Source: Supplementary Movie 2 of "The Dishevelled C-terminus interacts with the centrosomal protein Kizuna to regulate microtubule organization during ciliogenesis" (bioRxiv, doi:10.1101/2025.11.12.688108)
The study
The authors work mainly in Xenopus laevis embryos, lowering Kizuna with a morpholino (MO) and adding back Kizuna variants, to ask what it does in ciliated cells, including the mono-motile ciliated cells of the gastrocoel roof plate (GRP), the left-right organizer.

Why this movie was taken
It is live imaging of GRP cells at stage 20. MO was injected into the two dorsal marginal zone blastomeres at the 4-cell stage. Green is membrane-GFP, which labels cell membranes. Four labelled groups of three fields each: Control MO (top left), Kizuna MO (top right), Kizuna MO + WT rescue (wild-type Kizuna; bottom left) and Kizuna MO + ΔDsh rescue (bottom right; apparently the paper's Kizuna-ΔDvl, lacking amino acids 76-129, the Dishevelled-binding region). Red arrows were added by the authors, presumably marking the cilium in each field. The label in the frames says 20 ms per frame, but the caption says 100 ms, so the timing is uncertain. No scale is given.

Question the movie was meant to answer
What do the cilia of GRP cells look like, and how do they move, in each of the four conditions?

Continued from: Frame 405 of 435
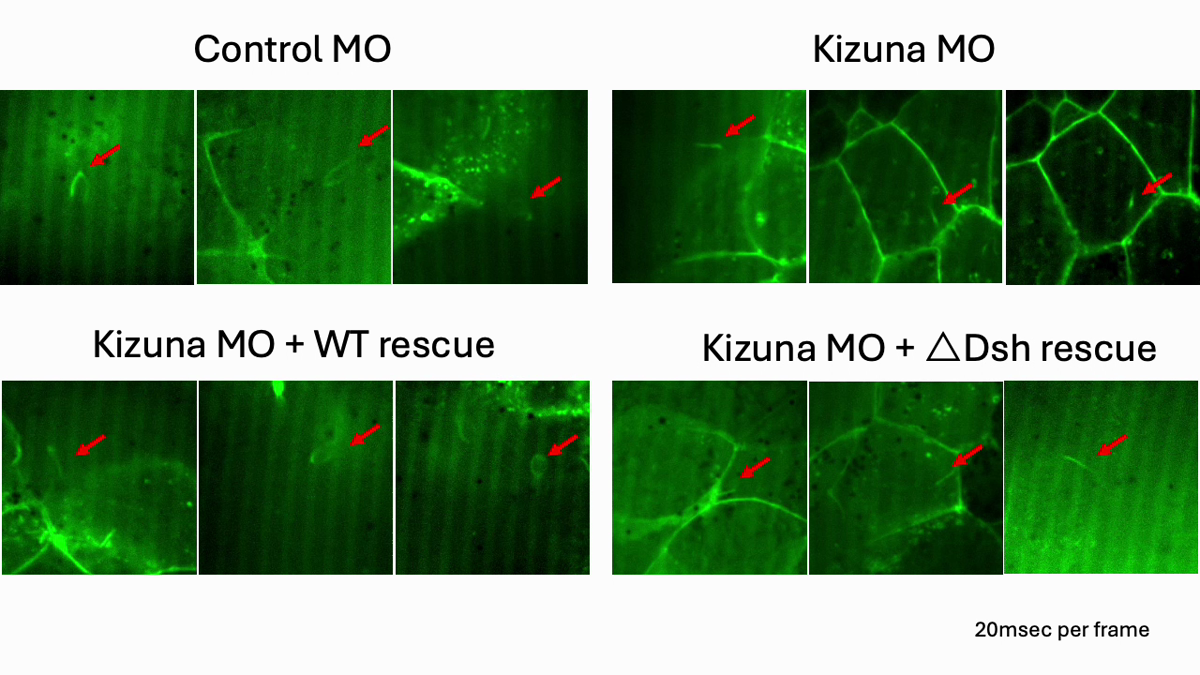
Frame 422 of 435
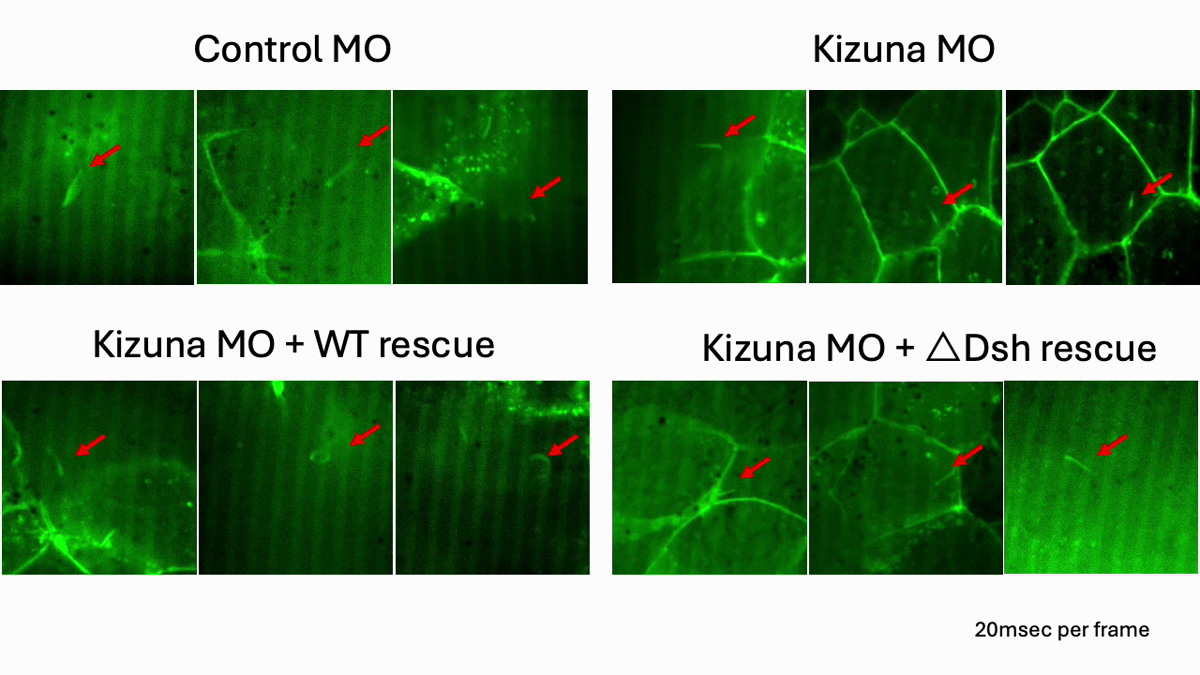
Control and wild-type-rescue axonemes still turn through wide arcs. The first control cilium narrows from an arch through a fork to a rod, then spreads into a tapering fan, and the second shortens to a small rod before ending as a long thin line. The second rescued cilium moves between open hooks and a closed ring, while the first stays a slender rod that bends slightly. The third field in each group repeats earlier images.

Kizuna-depleted cilia keep their orientation, and the third ΔDsh cilium, now almost straight, continues its slow one-way pivot. In the second and third depleted fields, the cilium is in focus together with the cell borders, so it probably lies low against the apical surface. That could reflect abnormal tilt as well as weak bending, but focal depth differs between fields, so the movie cannot separate them.

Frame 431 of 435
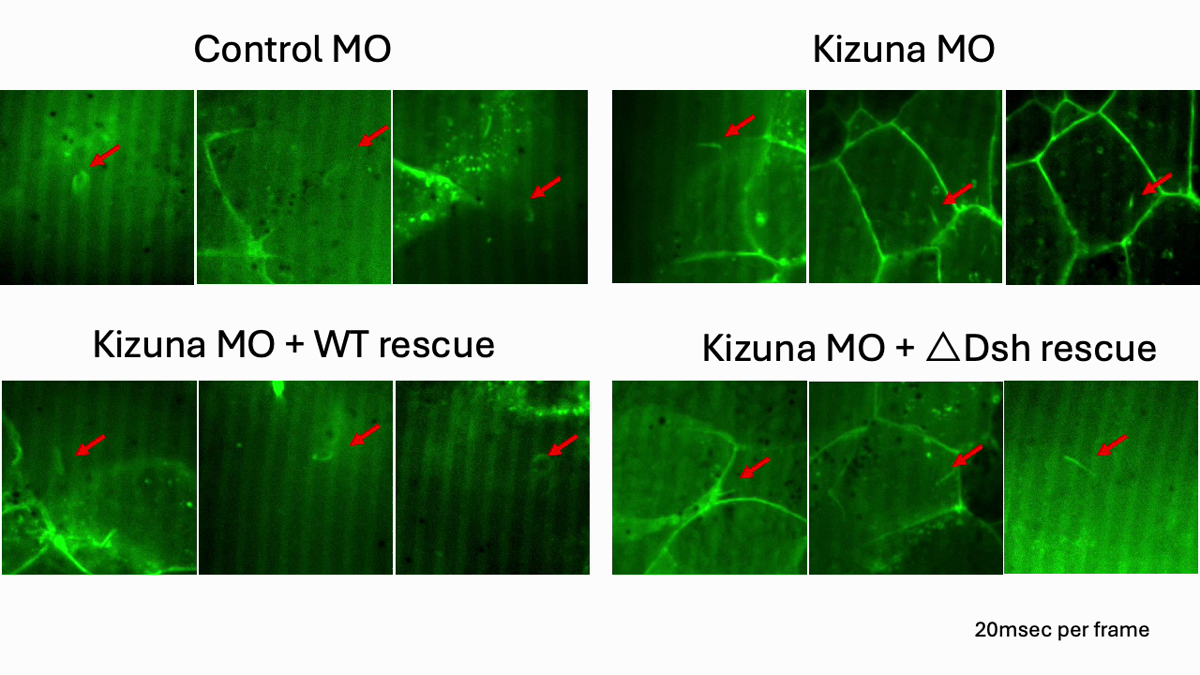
Control and wild-type-rescue axonemes are still bending widely at the end of the recording. The first control cilium goes from a fan to a rounded loop, probably because its shaft turns partly toward the viewer. The second dims from a thin line to a diffuse streak, as if leaving focus. The first rescued cilium shortens and lengthens again, and the second opens from a ring to a flattened hook. The third fields end on images already seen.

Kizuna-depleted cilia have held their orientation throughout, and the third ΔDsh cilium ends nearly straight and turned by about 12 degrees from its starting line, reached by slow drift and not by beating. Kizuna therefore appears dispensable for forming these cilia but needed for their wide sweep. The lack of rescue by ΔDsh suggests that Dishevelled binding contributes, if the deletion protein is stable and expressed here. With three fields per condition, beat frequency, rotation direction and leftward flow remain unresolved.

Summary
Each GRP cell carries one motile cilium anchored by a basal body; from other work, dynein-driven rotation of the posteriorly tilted cilium drives leftward flow (PMC2814853). Control and wild-type-rescue cilia bend widely around fixed sites for the whole movie. The first control cilium opens into a teardrop at frame 175, shortens to a hook by 201 and lengthens again by 214, as expected if it tilts through focus; one end stays put, probably the base. Rescued cilia alternate between hooks, loops and rings. Kizuna-depleted cilia hold their orientation throughout, with at most a 1-2% wobble. ΔDsh cilia are as still, except that the third loses about half its bow near frames 274-296 and then pivots slowly by about 12 degrees, without returning.

Each image is held for about four frames, so the movie has 100 different images: 2 s at 20 ms per image or 10 s at 100 ms. Only the third control and third rescued fields restart, at frame 218; the other ten run on without repeating until frame 434, when the movie loops. Beat frequency cannot be read.

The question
The movie answers the question largely. Cilia are present in all four conditions. Control and wild-type-rescue cilia sweep through changing hooks, loops and rings: successive images resemble each other only moderately (median shape correlation about 0.5-0.8). Kizuna-depleted cilia (0.96-0.98) and ΔDsh cilia (0.94-0.96) are nearly motionless. Depleted cilia look short, about half to four-fifths of the first control cilium's longest view if the panels share one magnification; ΔDsh cilia are slender and gently bent. Kizuna therefore appears necessary for wide motion, and ΔDsh does not restore it. In the companion movie of epidermal multiciliated cells, GFP-tagged ΔDsh is expressed but diffuse, whereas wild-type Kizuna forms apical dots that are probably basal bodies. Failure to reach the basal body is thus a likely cause, though expression in these GRP cells is not shown. Three fields per condition and differing focus limit this. True length, beat frequency, rotation direction and leftward flow remain unresolved.

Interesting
1. The third ΔDsh cilium straightens and pivots slowly in one direction in the second half of the movie. This is probably passive (cell movement, focus or fluid) and not a slow beat. Confidence is high that it does not cycle and low for the cause. High-speed imaging with labelled basal bodies, and dynein-arm staining, would show whether the motors are present and the base moves.

2. Two Kizuna-depleted and two ΔDsh cilia lie close to cell borders, and the depleted pair are in focus with them. They may tilt abnormally or lie flat, and short cilia together with misplacement also follow loss of the basal-body polarity protein Prickle3 in the GRP (PMC4827067). Confidence is low, because posterior placement is normal in the GRP and control focal planes differ. Three-dimensional imaging of basal bodies, cilia and junctions, with the body axis marked, would measure position and tilt.

3. Membrane-GFP-positive bodies travel on curved paths in control and rescue fields: one leaves the third control cilium at frame 118, slows and turns through about a quarter circle around it by 183, and another loops in the second rescued field at frames 27-75. No travelling bright body was seen in the depleted or ΔDsh fields over the first half, but those are focused nearer the cell surface. Confidence is moderate that beating cilia swirl the fluid and low for the difference between groups. Tracking added beads at matched depth would test it.

